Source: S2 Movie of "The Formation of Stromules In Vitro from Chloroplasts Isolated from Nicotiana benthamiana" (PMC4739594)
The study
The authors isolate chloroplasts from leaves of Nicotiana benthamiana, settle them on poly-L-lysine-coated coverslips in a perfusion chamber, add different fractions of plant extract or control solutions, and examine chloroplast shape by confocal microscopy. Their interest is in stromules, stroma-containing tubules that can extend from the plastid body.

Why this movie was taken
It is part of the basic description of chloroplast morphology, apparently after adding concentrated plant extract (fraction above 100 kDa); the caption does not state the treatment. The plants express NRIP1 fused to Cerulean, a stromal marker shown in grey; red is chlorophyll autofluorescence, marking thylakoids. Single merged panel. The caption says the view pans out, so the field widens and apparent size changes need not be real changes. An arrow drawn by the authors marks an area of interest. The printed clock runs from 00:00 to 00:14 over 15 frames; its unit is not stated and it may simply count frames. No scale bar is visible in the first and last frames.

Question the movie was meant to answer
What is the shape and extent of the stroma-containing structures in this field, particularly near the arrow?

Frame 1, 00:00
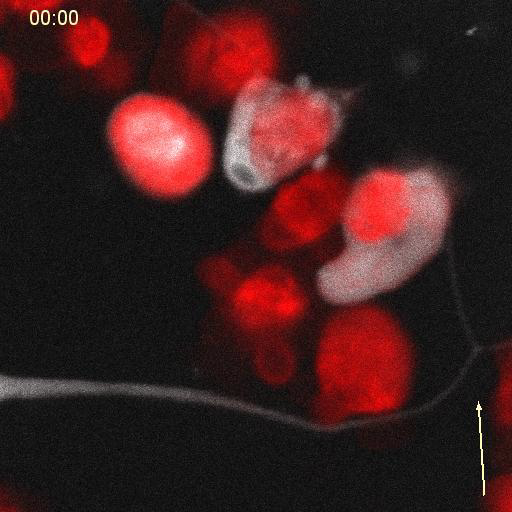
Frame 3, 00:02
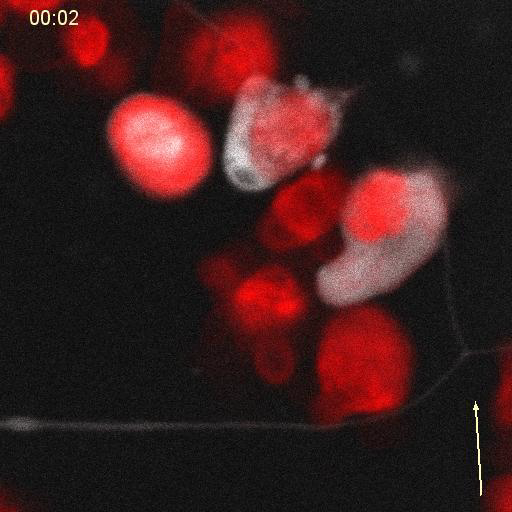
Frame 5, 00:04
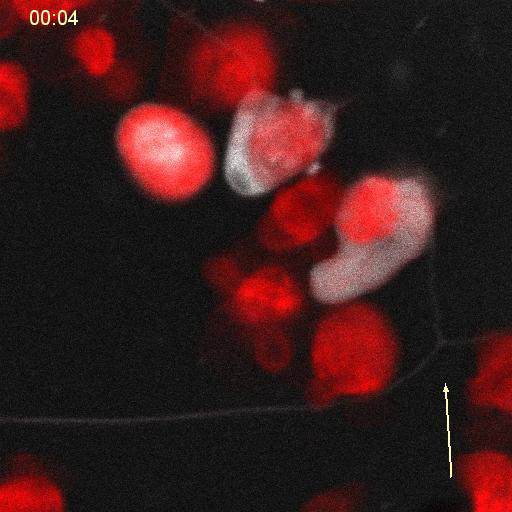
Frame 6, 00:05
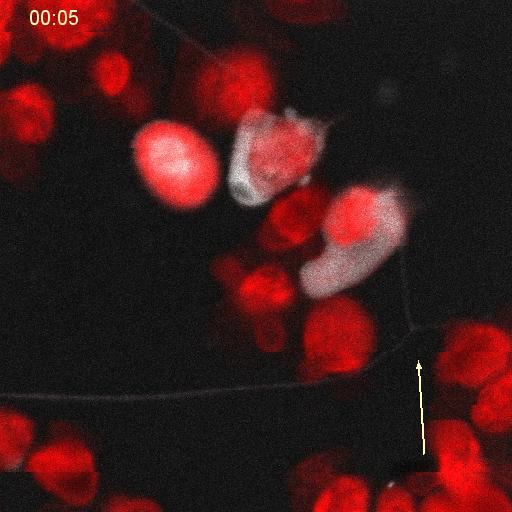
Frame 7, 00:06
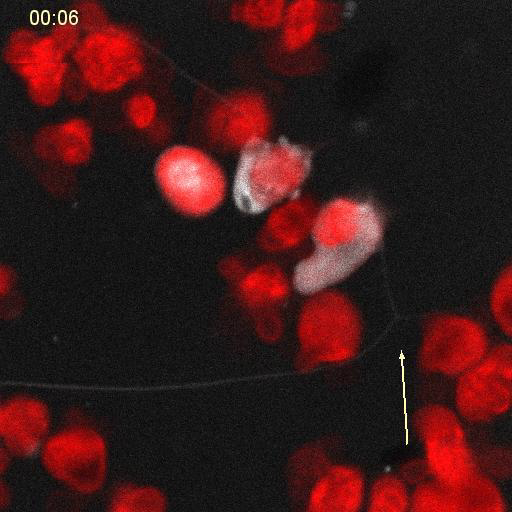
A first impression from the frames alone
Three-way stromal junction moves as one mechanical unit and keeps its Y shape. Seen: when the long tubule straightens, the junction shifts toward it, the side arm lengthens and the lobed-chloroplast arm swings, while nearby plastid bodies stay almost still. Three arms persist to about frame 11. Established: fluid membrane tubes joined at a node adjust angles to balance tension. Inference: the arms are physically joined or adherent, possibly a branched stromule or a contact between tubules from different plastids. Stromal continuity between plastids is disputed, so a load-bearing node in isolated organelles matters, although exchange is not shown.

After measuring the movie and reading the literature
A stromule branch point moves without breaking
In one field of isolated chloroplasts, a fork where three thin stroma-filled tubes meet shifts sideways as one tube straightens and the three arms stay joined, but the paper already presents this fork as a branched stromule and it is not shown whether the tubes are truly fused.

What cannot be tested comes first: these files hold no focal stack of the fork, no bleaching and no applied force, so whether the tubes are fused, and what moves them, stays open. The evidence is one fork in one movie, over four frames.

Three stroma-filled tubules meet beside the authors' arrow: one runs to a lobed chloroplast, one becomes a very long tubule going left, one runs right towards a red body. The first reader said this fork moves as a unit. The pixels support that. With zoom removed using chlorophyll, the fork moves 10.6 px left and 3.0 px down between frames 1 and 4. All five plastid bodies measured shift under 1 px in frames 2-3 and at most 1.3 px in frame 4. The one other thin tubule in view shows no consistent shift, though its noise is several pixels, so a drift shared by all thin strands is unlikely. Meanwhile the outer part of the long tubule straightens about a pivot beside the lower red body, and the nearer part and both other arms follow the fork.

The angles stay near 120, 138 and 102 degrees over frames 1-4. They are reproducibly off the 120 degrees expected of three equally tensed fluid tubes in a plane (PMC10339789), and they differ in frames 5 and 9. So the Y persists, but it is neither rigid nor ideal. The side arm is lost near noise after frame 9.

This makes a chance crossing in depth unlikely. It does not separate a membrane-continuous branch from tubules stuck or hooked together; the bright fork fits either. A link between plastids has little support: the side arm fades at the edge of a red body with no stromal signal. The far bulb of the long tubule drifts in frames 13-15, which makes flow a plausible pull, but the tubule near the centre barely changes then and the bulb is unseen in frames 1-4.

The paper names this structure already: text and caption call S2 stromule branching. None of its five figures shows this node, and the passages read say nothing of its movement. In cells, branching is known alongside ER (PMC10726010), and an older study that could not be read has tensioning and branching in its title. None of five other movies has an equivalent fork. What remains new is small: one measured case of a stromule fork outside the cell surviving displacement with its arms moving together.

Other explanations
1. Adhesive contact or hooking without continuity: about 28%. For: bright node, angles off 120 degrees, sticky isolated organelles; a looped filament would move the same way. Against: no sliding and no fourth arm seen; neither excludes it.
2. Strands crossing at different depths, moved together by local flow: about 7%. For: no z-stack here; all three arms move broadly leftward. Against: a crossing normally shows four arms; a second tubule in the same field does not move likewise (one tubule, several px noise).
3. Zoom, drift or scan artefact: under 5%. Against: frames 1-3 differ in scale by 0.2% and controls stay within 0.9 px while the node moves 9 px left.
4. The side arm joins a different plastid: 5-10%, compatible with either a branch or a contact. For: it runs towards a red body. Against: in the average of registered frames 7-9 it fades at that body's upper left edge, with a separate faint spot beyond; the body shows no stromal grey. The long tubule ends at a bright bulb; second plastid or swollen end cannot be told.

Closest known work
Nearest opened: PMC4739594 (source). Same: this very branch, reported as branching. Left as new: only the measured joint displacement of one node.
PMC10726010 (opened by passages): stromules in living cells branch through alignment with ER tubules, citing Schattat 2011a. Same: branched stromules. Differs: in cells, with ER. Schattat 2011a (PMC3091094) could not be opened.
PMC4719081 (opened by passages): reviews the dispute over stromal continuity between plastids; its authors favour no exchange. No node mechanics in the passages read.
PMC12608775 (opened by passages): notes occasional branching during elongation, and cites Erickson and Schattat 2018 on membrane tubulation (not opened).
PMC10339789 (opened by passages): fluid ER nanotubes balance at 120 degrees at three-way junctions. Similar physics; different membrane; this node is off 120 degrees.
Gunning 2005, title listing stromule tensioning, anchoring, branching and bridging: seen only in reference lists; may well already cover this in cells.

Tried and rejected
Two automatic three-ray fits: the first collapsed, the second failed in frames 2 and 10; replaced by line fits. Rejected an exact 120-degree law and strictly constant angles (frames 5 and 9 differ). Tested field-wide drift of thin strands with a second tubule: no consistent shift. Rejected the streak above the side arm in frame 9: detached, in one frame, resembling the drifting streaks in frames 1, 4 and 11. No conversion to microns or seconds (no scale bar, no clock unit). No tension ratios from angles, since projection is unknown.

